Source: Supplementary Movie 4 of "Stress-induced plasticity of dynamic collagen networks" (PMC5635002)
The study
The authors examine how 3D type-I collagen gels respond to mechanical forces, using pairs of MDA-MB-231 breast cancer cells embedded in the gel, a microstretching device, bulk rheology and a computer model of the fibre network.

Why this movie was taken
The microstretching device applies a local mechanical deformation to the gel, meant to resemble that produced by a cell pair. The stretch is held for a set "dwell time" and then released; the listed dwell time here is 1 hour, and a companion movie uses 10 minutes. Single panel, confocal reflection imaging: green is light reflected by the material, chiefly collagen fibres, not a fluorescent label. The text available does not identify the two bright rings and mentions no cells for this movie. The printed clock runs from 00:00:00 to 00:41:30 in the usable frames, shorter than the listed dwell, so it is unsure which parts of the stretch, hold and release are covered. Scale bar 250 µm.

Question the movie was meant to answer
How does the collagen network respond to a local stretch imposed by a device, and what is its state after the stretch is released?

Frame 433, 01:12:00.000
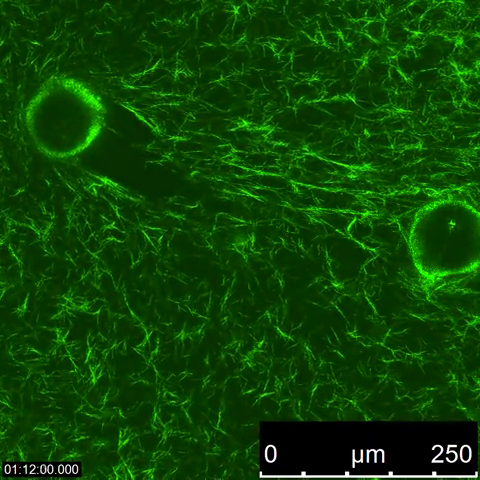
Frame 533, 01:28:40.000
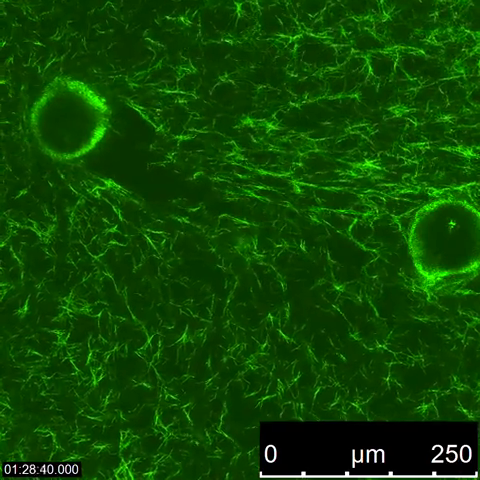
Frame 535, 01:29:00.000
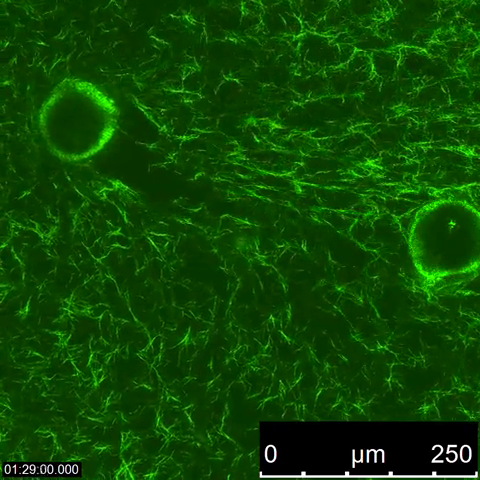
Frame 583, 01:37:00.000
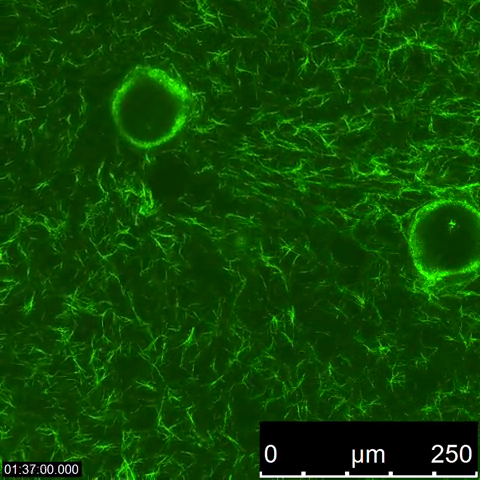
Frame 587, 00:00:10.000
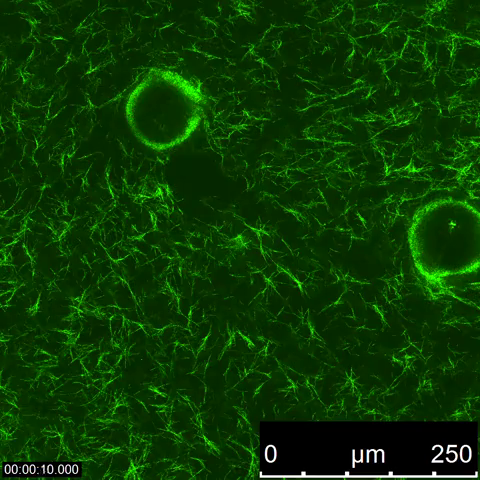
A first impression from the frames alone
Collagen keeps most of its displacement and part of its alignment although the probe has almost returned. Seen and measured in the notes: at 1:37:00 the moving probe is about 16 µm short of its start, yet fibres between the probes are still about 35-45 µm out of place. Near the fixed probe the orientation score is 0.38, against 0.25 at the same probe spacing during the pull. A purely elastic network tied to the probe should pass back through the same state. Inference: weak contacts slipped and re-formed, so the network gained a new rest shape. The residual stretch is too small to explain the mismatch alone, but compression by the returning probe, fibres caught out of place, or a focal shift remain possible.

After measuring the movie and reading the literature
Collagen stays displaced while the needle returns
In one gel held stretched for about an hour, collagen was still up to about 54 µm out of place with the needle nearly home, but the same gel's earlier 10-minute run also lagged until it jumped back between two frames, so the lag alone does not prove a permanent change.

The decisive tests, withdrawing the needle, equal strokes in fresh gels and imaging in depth, cannot be run on this record. Everything below is one gel stretched twice, once per dwell time.

The first reader's observation is correct. The file is one 97-minute sequence played twice. The moving needle travels 117 µm and returns to 16 µm short of its start. At that position 10 of 10 tracked gel points are further from home than at the same needle position during the pull; the five between and above the needles are 21-45 px out against 3-5 px. Direct matching of first and last frames finds upper-right fibres 54 µm away at correlations of 0.80-0.89, against a wrong-place maximum of 0.59. That excludes a different focal layer there; elsewhere identity rests on tracking. Alignment is higher on the way back in all four fixed boxes, but when boxes follow the fibres at only 3 of 5 points, and it fell at one.

The authors report this: Supplementary Fig. 5C3 boxes the region as irreversible. The nearest earlier paper, PMC2691583, saw collagen fail to recover when capillary tips returned, with near-reversibility after crosslinking. The finding is therefore ordinary.

Its cause is untested. The 10-minute companion was filmed earlier in the SAME gel: its last frame matches this movie's first at 0.90-0.99 over most tiles, and its stroke was smaller (65 px). There too the fibres lagged, by 20-25 px with the needle back in x but 16 px off in y. Then, in one 10-s step with a still needle, they jumped 12-17 px toward home by direct matching; my tracker hit its limit there and cannot size the jump. Retained alignment at one between-needle point fell as well. Only after this does the gel look recovered.

So a large lag does not by itself show a new rest shape: in 1 of 2 runs most of it was recoverable. Gel stuck to the needle or caught at another depth could hold it (inference); a touch or a short recording gap is also possible. The 1-hour movie shows no such jump and ends with fibres still drifting home.

Evidence for real plasticity remains: the 1-hour run kept a larger fraction of peak displacement at 10 of 10 points, and kept alignment near the fixed needle where the 10-minute run had returned to baseline. But stroke, earlier stretching and end point differ, so dwell time is not isolated. I put some plasticity at 0.7, and permanence of the whole displacement at 0.2.

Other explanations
1. Unfinished return or slow recovery only (0.15 as sole cause). FOR: probe 16 µm short, approximate probe spacing 335.5 against 322 px at start, fibres still moving. AGAINST: between-probe fibres are 2-3 times the probe's own shortfall out of place, with only 3-5 px at that position on loading.
2. Needle sticking, slipping or dragging gel out of plane (0.5 as a large contributor; untested). FOR: Movie 3 jump with a stationary probe; dark void by the moving needle; fibres moved about 43 px for 101 px of probe. AGAINST: contact and depth never seen; no jump in Movie 4.
3. Focal shift (0.05 as main cause). FOR: brightness rises from about 56 to 71; many tiles match poorly; frame 583 is hazier and softer. AGAINST: upper-right match at 0.80-0.89; continuous tracking. Added haze and noise LOWERED alignment in the one box tried (0.43 to 0.31), so haze is unlikely to create the retained alignment.
4. Compression or buckling by the returning needle (0.3, local). FOR: curled bright clump beside the needle; alignment lost at upper-middle (0.09). AGAINST: it cannot move upper-right fibres toward the moving needle.
5. Movie 3 jump is a touch, a refocus or a recording gap (0.4). FOR: one frame, tile correlations 0.3-0.7 across it. AGAINST a long gap: clock runs on; nearly flat before (about 0.2 px per 70 s), quick relaxation after.
6. Larger stroke and prior stretch rather than dwell (0.5 for the between-movie difference). 101 against 65 px, Movie 4 begun on the Movie 3 gel.

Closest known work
Nearest opened: PMC2691583 (passages). Collagen pulled between two capillary tips; 'the gel never recovers its initial configuration once the capillary tips return'; alignment permanently imprinted above about 10% strain, near-reversible after glutaraldehyde. Differs: strain cycles, not 10 min versus 1 h dwell.
PMC5635002 (source, opened): same movie, same claim; lacks loop and caveats.
PMC6472805 (opened, passages): cell-driven irreversible collagen and fibrin remodelling within minutes, partial recovery after lysis. Differs: cells, not needles.
PMC8115695 (abstract only): plastic collagen reorganisation by organoid branches.
LEFT AS NEW: only the one-frame recoil in Movie 3 and the shared gel. One search for recoil or stick-slip returned nothing on point; weak evidence.

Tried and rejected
MEASUREMENTS AGAINST MY READING OR LIMITING IT:
- My tracker's search limit was 12 px and four Movie 3 points hit exactly 12.0 px at the jump; one (btw3) mislocked by -11 px in y. Tracked jump size is therefore invalid; the 12-17 px comes from direct matching and frame-1 matching (-25 to -8/-9 px upper right). The roughly 37-39 s tail fits use post-jump tracking and are approximate.
- 'Needle back' in Movie 3 is true in x only: it was still 16 px off in y at frame 199, with approximate probe spacing 314.5 against 322 px at start.
- One lab-frame box rose in alignment after the recoil (0.17 to 0.24) before ending at 0.17.
- Fibre-following alignment fell at upper-middle in Movie 4.
- No recoil in Movie 4.
REJECTED: focal shift as main cause upper right; second half of the file as a repeat; fresh gel per movie (Movie 3 end matches Movie 4 start at 0.90-0.99 over most tiles).
FAILED: tile matching of unstretched to fully stretched gel (0.28-0.55), so peak values rest on step tracking.

